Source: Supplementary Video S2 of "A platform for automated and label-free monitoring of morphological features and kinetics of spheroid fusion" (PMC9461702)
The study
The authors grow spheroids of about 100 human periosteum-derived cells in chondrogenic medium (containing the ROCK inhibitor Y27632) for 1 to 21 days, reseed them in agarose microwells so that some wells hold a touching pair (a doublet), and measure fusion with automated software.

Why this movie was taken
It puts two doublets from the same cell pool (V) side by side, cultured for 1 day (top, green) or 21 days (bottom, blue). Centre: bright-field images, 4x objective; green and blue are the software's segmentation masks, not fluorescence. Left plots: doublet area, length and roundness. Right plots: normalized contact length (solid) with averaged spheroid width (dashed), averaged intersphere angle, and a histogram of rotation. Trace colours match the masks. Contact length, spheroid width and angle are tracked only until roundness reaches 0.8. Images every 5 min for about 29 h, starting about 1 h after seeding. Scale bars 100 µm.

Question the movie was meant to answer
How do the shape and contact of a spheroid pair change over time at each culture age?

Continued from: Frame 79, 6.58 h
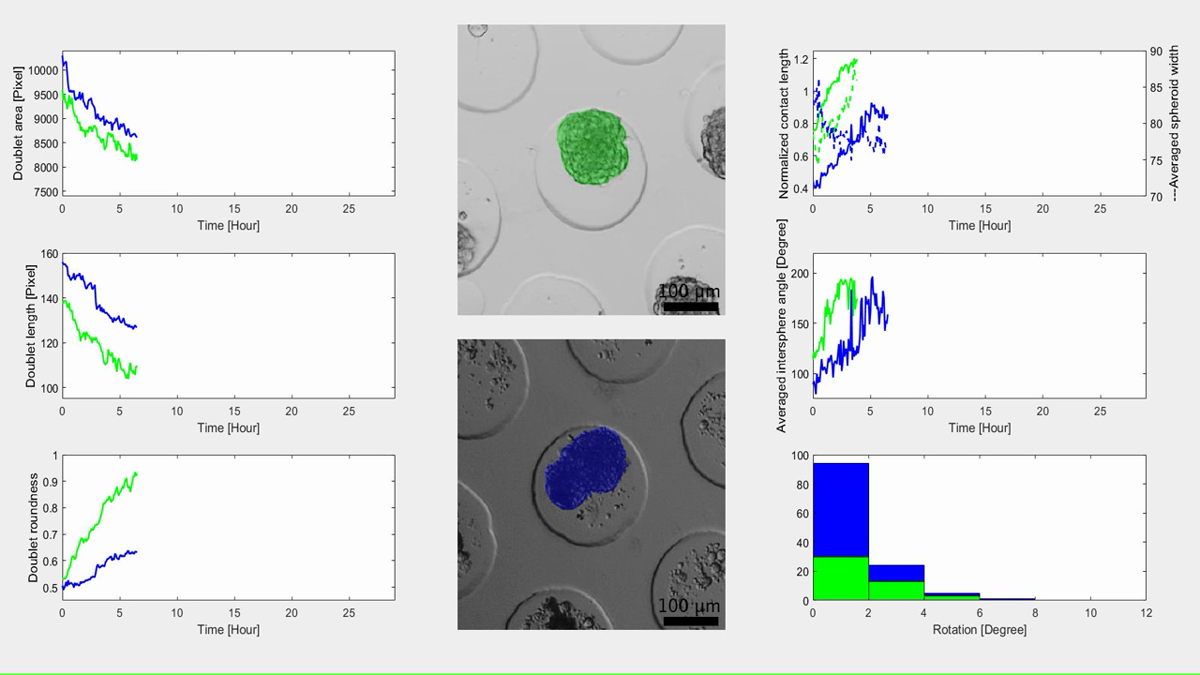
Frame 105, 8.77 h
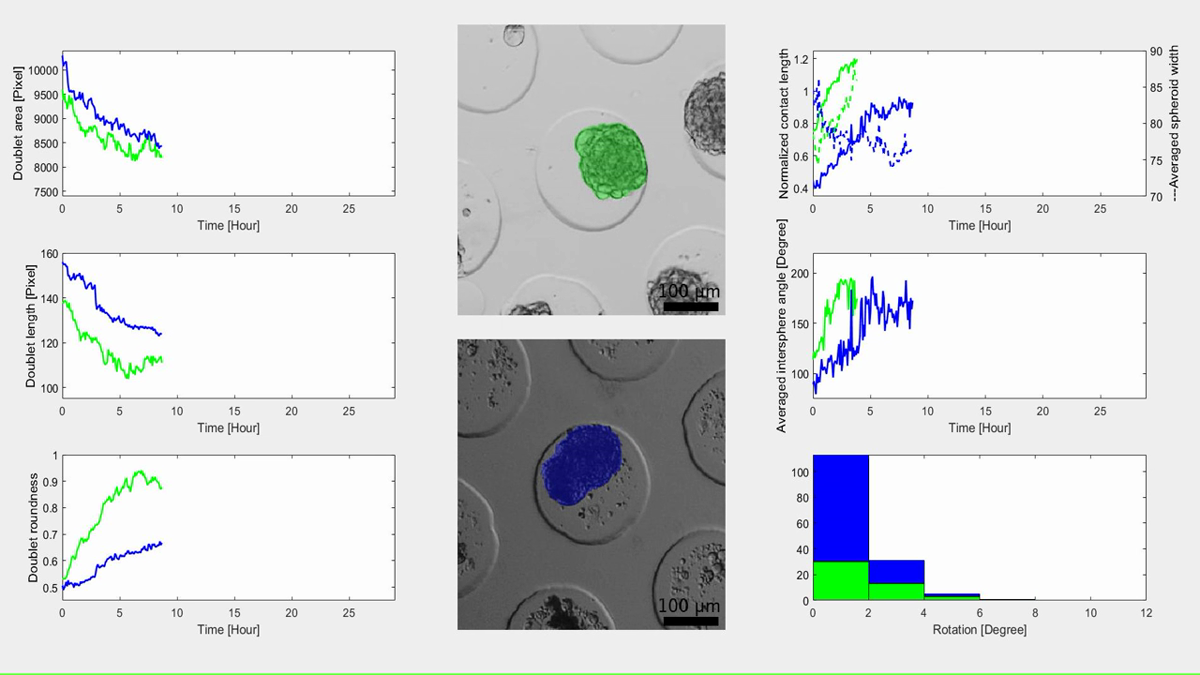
The 1-day tissue stays fused but stops rounding. Roundness peaks near 0.94 at about 7 h, then slips to about 0.87, while length rises to about 113 pixels and projected area shows no lasting fall. Length and roundness now worsen together, so this is a real surface deformation rather than the axis ambiguity I suggested at 6.58 h. A lobe of surface cells bulges from one side by 8.4 h, set off by a shallow notch, as the tissue moves across its well to the opposite wall. Surface cells may be loosening or migrating where tension is low, perhaps helped by ROCK inhibition, but a turn of the tissue that brings an existing bump into profile would look similar. The old partners have not separated.

The 21-day spheroids continue steadily: length falls from 127 to about 124 pixels, roundness reaches about 0.66 and contact about 0.92. Their remaining cleft is becoming shallower, so slow rounding follows neck closure, although a small dip in measured width inflates part of the contact gain.

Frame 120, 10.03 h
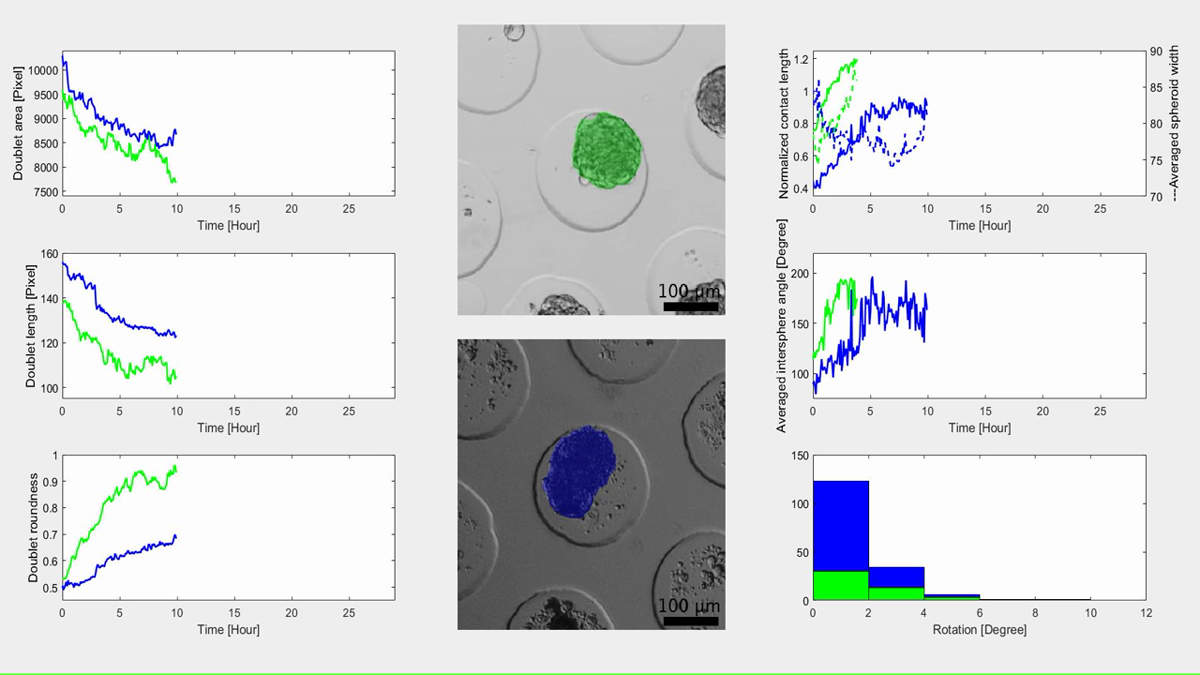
The 1-day tissue settles back toward a near-sphere, but its apparent shrinkage is partly an outline effect. Length falls from about 113 to 104 pixels, roundness recovers from 0.87 to 0.95, and projected area drops 7–8%. The pale lobe sits inside the mask until about 9.2 h; from 9.4 h clear, rounded bulges lie outside it, first on the upper side and finally at the lower edge. They could be loosely attached surface cells or large blebs. The dense core does look compact and round, so tension probably still holds it together, while its surface stays changeable.

The 21-day pair swings toward a steeper orientation in its well, including one turn of about 8–10°. Its roundness rises to about 0.69 as width recovers from about 75 to 80 pixels and length barely falls. Area also rises, so a tilt showing a broader face may contribute alongside real rounding. Normalized contact slips below 0.9 mainly because width grows, not because the neck reopens; a shallow cleft remains.

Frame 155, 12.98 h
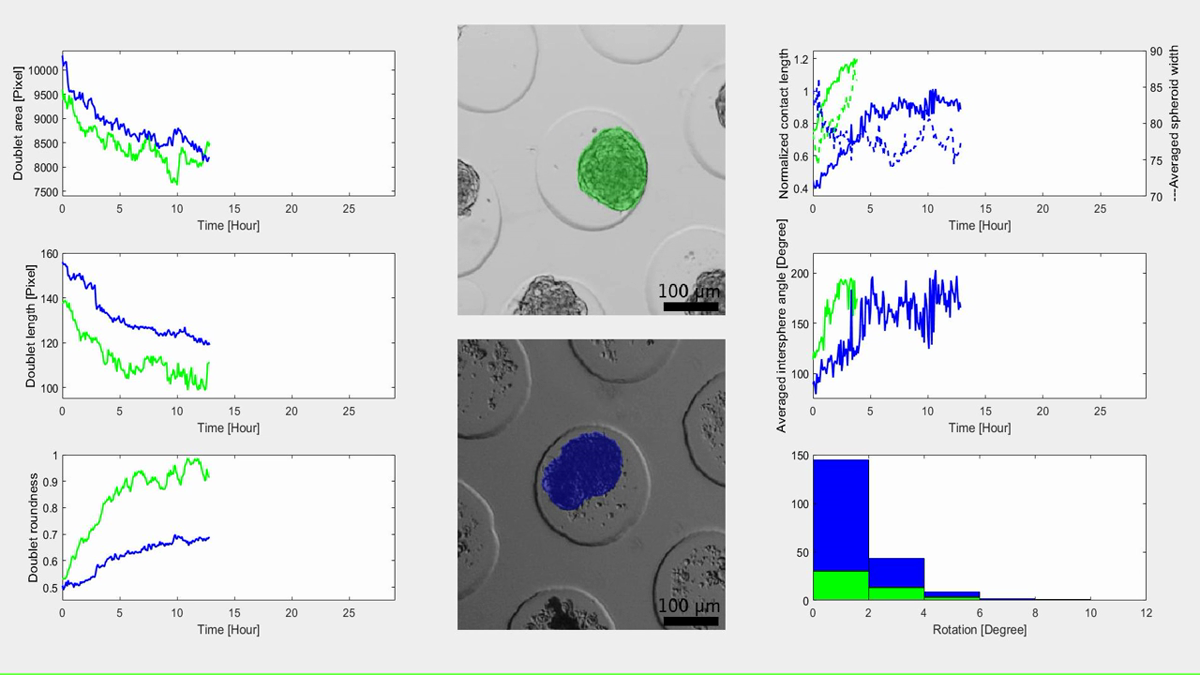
The 1-day tissue stays fused as a near-sphere but keeps deforming at its surface. Its area rebounds from about 7,650 to 8,300 pixels by 10.5 h as the pale peripheral bulges fall within the mask again, confirming that much of the preceding shrinkage was an outline effect. Roundness peaks near 0.98 around 11-12 h, then drops to about 0.92 while length rises from about 100 to 112 pixels. Pale lobes protrude from the flanks at 12.5 h, and the tissue then shifts toward the well wall and becomes more elongated. Surface cells are probably moving around a cohesive core, though tissue turning could contribute.

The 21-day pair becomes smaller in outline without becoming much rounder: area falls about 6% and length drops from 123 to 120 pixels, while roundness stays near 0.68. Measured width falls too, so compaction or a changed tilt fits better than bulk fusion. Contact briefly reaches about 1, then settles near 0.92, and a shallow waist persists as the pair turns back to a more oblique orientation. Stiff matrix may be holding rounding back.

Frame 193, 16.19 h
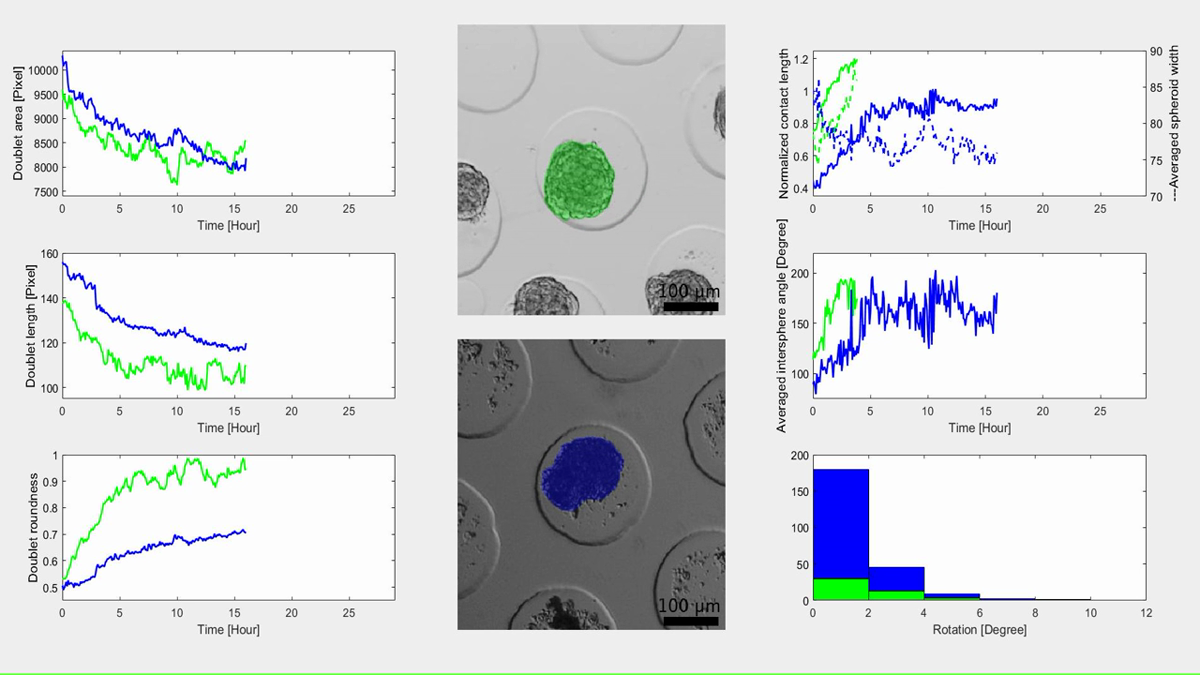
The 1-day tissue remains one cohesive, near-round body while its surface keeps changing. Roundness recovers to about 0.97 and length falls about 10% by 14.6 h, so the elongation at 12.98 h was transient and not a lasting loss of tension. Pale, thin-edged protrusions then extend from one side toward the well wall, and by 15.4 h a thin strand reaches its rim; they are probably surface cells or large blebs, and rounded bulges appear on neighbouring spheroids too, so this is not peculiar to fusion. Soon after the strand disappears, the tissue slides about 60 µm to the opposite wall between 15.7 and 16.2 h. Its notched side keeps facing the same way and its texture hardly rotates, so it slides rather than turning like a wheel in the image plane, and neighbouring spheroids barely move meanwhile, which argues against a shared drift. Release of a tether or pulling by surface cells could explain it; nothing here measures the force.

The 21-day pair rounds slowly, from about 0.68 to 0.71, as length falls slightly. Contact stays near 0.92 and the shallow waist persists. Almost every new turn is under 2°, so reorientation explains little of this change; slow remodelling, with slight compaction, is more likely.

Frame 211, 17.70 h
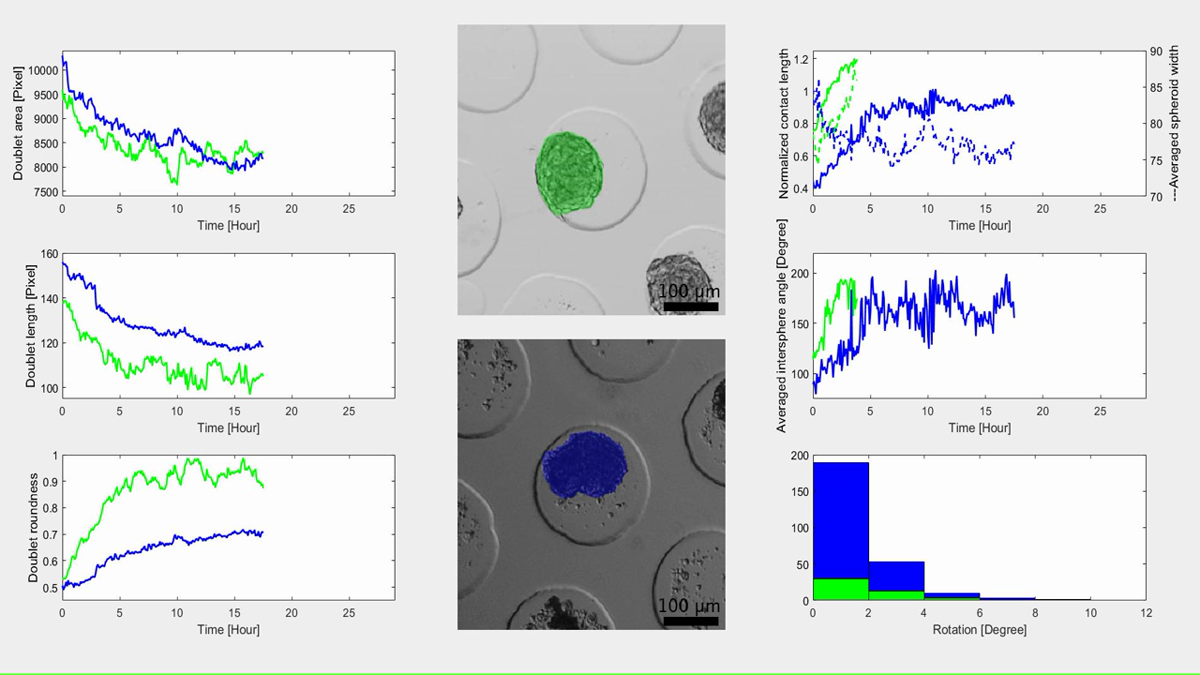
The 1-day tissue stays fused but stretches again: roundness first stays high, then falls from about 0.97 to 0.88 as length dips and rebounds by nearly a tenth. Area ends slightly below where it began, so the body is changing shape, not growing. It lies against the well wall, where surface-cell rearrangement, contact with the wall or a turn of the tissue could explain this. Neighbouring spheroids also shift within their wells, in different directions. That again argues against a shared drift, and makes movement driven by each spheroid's own surface cells plausible, though local fluid motion is not excluded.

The 21-day pair turns from oblique to nearly level, with about eight new steps of 2–4°, while rounding stalls near 0.70–0.71 and length hardly changes. Contact briefly nears 1 and returns to about 0.93, and the cleft on its lower flank is clear again. Its slight area gain probably reflects a changed view as it turns. Closure remains uneven, probably because the matrix-rich tissue resists rearrangement.

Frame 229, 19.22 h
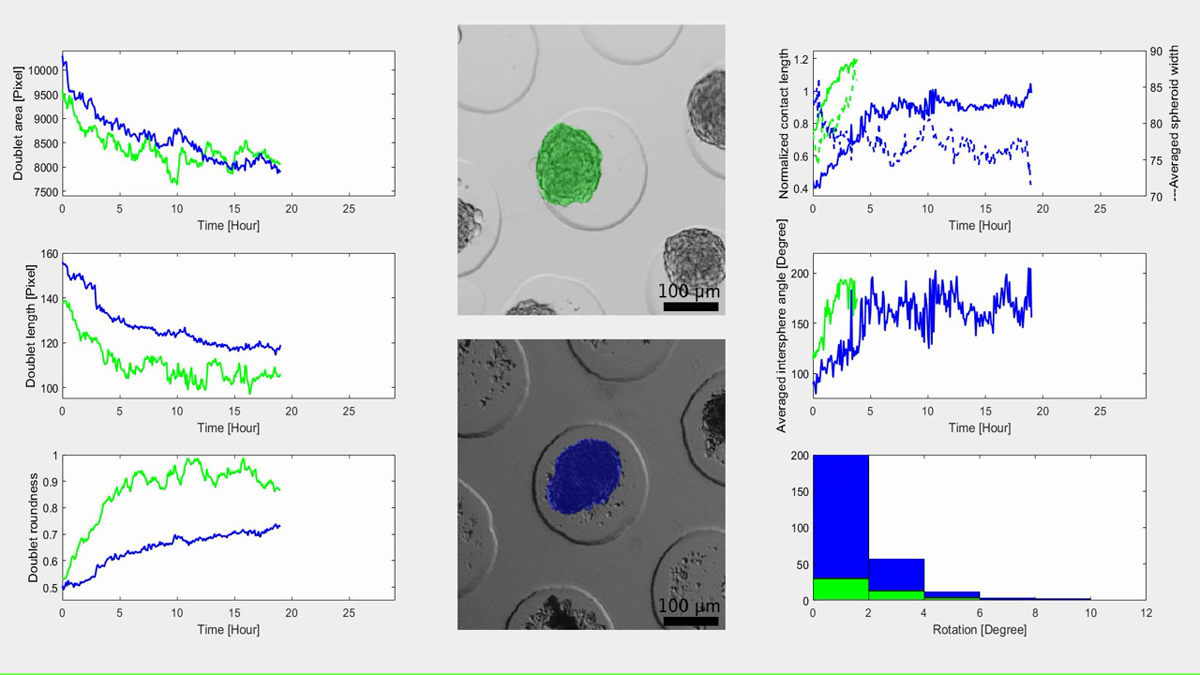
The 21-day pair reaches its roundest shape yet, about 0.73, but a changing view probably contributes. It turns back from nearly level to oblique, mostly by small steps, and by 19.2 h the lower-flank cleft that was clear at 17.7 h is hard to see, with pale, loose cells or debris now lying against that flank. Contact jumps above 1 and the angle passes 200° only at the end, as measured width drops by about 6%, so part of that jump comes from dividing by a narrower spheroid or refitting a nearly cleftless outline. Length barely falls and area drops about 3%, which fits slow closure with slight compaction, or a turn that hides the cleft.

The 1-day tissue stays fused against the well wall but remains slightly elongated: roundness recovers to about 0.9, then slips to 0.87, with length nearly steady. Neighbouring spheroids keep shifting and one bears rounded surface bulges, again suggesting that restless surface cells are not specific to this pair.

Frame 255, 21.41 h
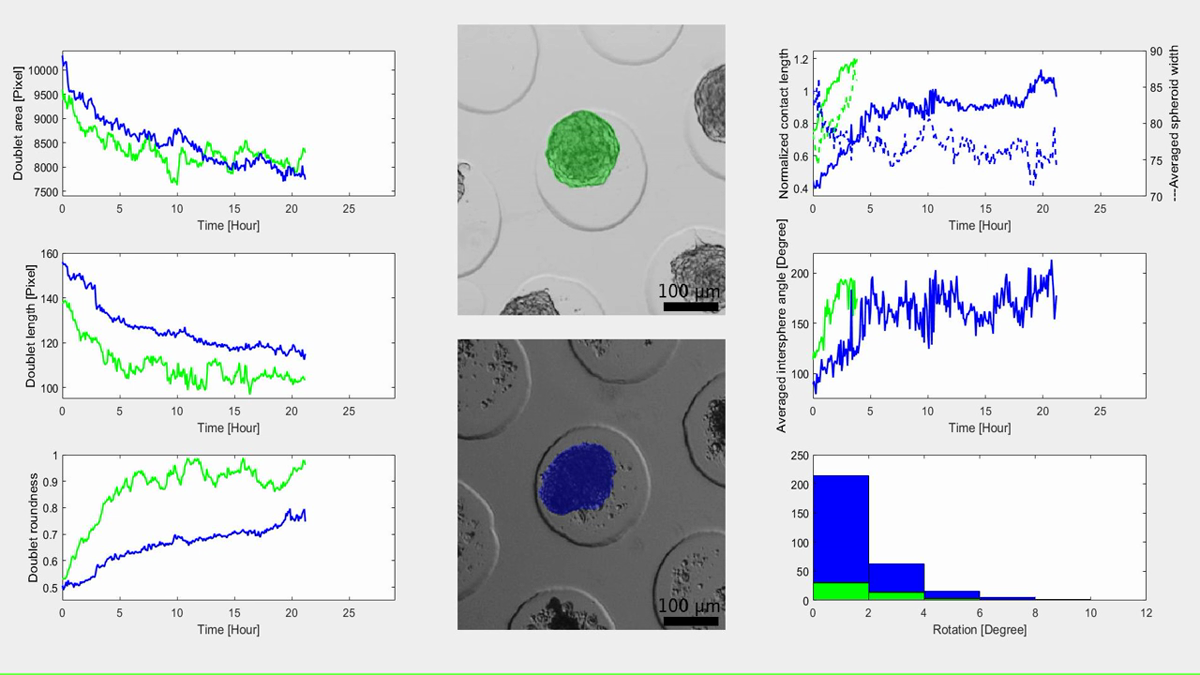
The 21-day pair is drawing in as one short, egg-shaped tissue, but its last cleft is only partly closed by the tissue itself. Pale, granular material, probably loose cells or debris, collects in the lower-flank notch and is counted within the outline, helping to hold contact above 1 for most of the interval. The denser tissue also changes: its waist widens by about a tenth soon after 19.2 h, so some real closure is likely, although a changed view could still help. Whole-outline roundness rises from about 0.73 to nearly 0.8 by 20 h, then fluctuates and ends near 0.75, while length falls about 3–4% and area only about 2%. The extra 4–6° turns may partly reflect a less certain long axis, and the late dip in contact shows that the boundary fit is no longer firm.

The 1-day tissue recovers its near-sphere, roundness climbing from 0.87 to about 0.97 with only a few per cent change in area. Its elongation was therefore transient again: the cohesive core probably pulls back under surface tension, while pale bulges at its edge and ragged neighbours show that surface cells remain restless.

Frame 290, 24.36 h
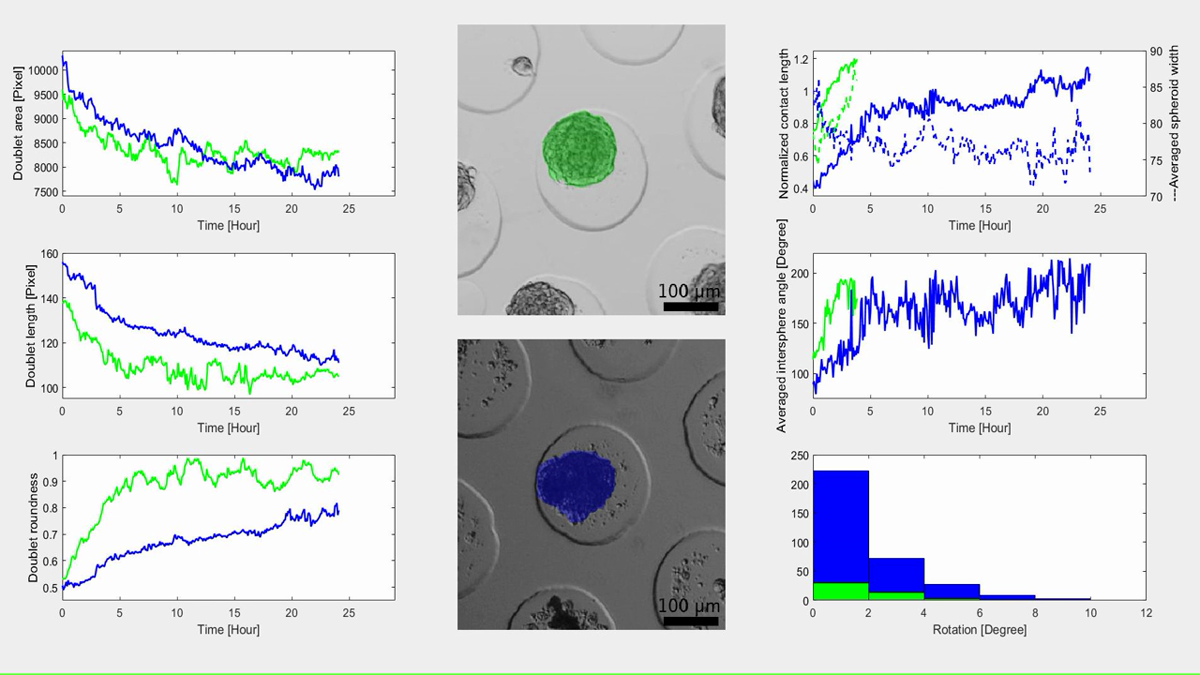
The 21-day outline nears the roundness the 1-day pair passed about 20 hours earlier, but loose material flatters it. Roundness recovers from about 0.75 to touch 0.8 as length falls about 3%, and contact climbs to about 1.1. Meanwhile the pale, granular plug in the former cleft grows, and by 24.4 h it protrudes from the lower flank as a blunt bulge inside the outline; it is probably loose cells or debris, perhaps being taken up by the tissue. The dense tissue, judged without that plug, also rounds up, but less than the whole outline, and its waist does not widen further, so the high contact value overstates closure. Area dips near 22 h and partly rebounds, so compaction cannot explain the rounding; slow rearrangement under surface tension probably explains part of it. The body also swings from steeply oblique to nearly level, with many more 4–6° steps, though its shrinking long axis makes each turn less certain.

The 1-day tissue dips to about 0.9 roundness near 22–23 h and recovers to about 0.93. Thin protrusions extend from its flank toward the well wall at 21.9–22.9 h and are later less evident, so surface cells are probably active outside a cohesive core, as on its drifting neighbours.

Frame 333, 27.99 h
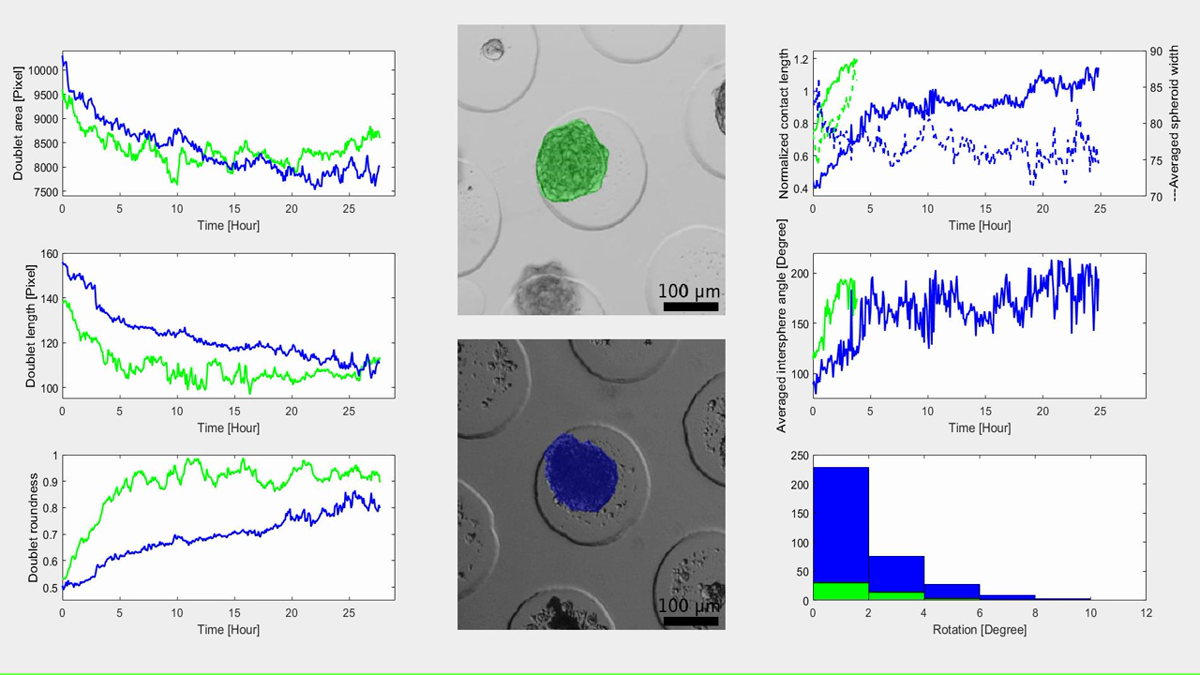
The 21-day pair now passes the 0.8 roundness at which contact tracking stops, at about 24.9 h against less than 4 h for the 1-day pair. Roundness peaks near 0.86 by about 25.5 h, then fluctuates and ends near 0.80. The dense tissue rounds up at the same time, and the pale plug on its lower flank draws in, so this peak is not just an outline effect. Area swings without a lasting fall, so the body is probably remodelling slowly under surface tension, not simply compacting. Toward 28 h the dense tissue lengthens again toward the well wall, tipped by a paler, translucent lobe. That corner could be surface cells or a bleb spreading beside the wall, a turn that shows a longer profile, or residual stiffness; the lobe alone does not show that rounding is incomplete.

The 1-day tissue rounds briefly, then becomes angular: area rises about 6%, length grows about 8% and roundness slips to about 0.90. Such a rapid gain more likely reflects surface cells pushing outward or tissue flattening than growth. Two neighbours blur and one overlaps its well rim while the doublet stays focused, so they have probably lifted. Fluid disturbance could therefore contribute to movements in these wells.

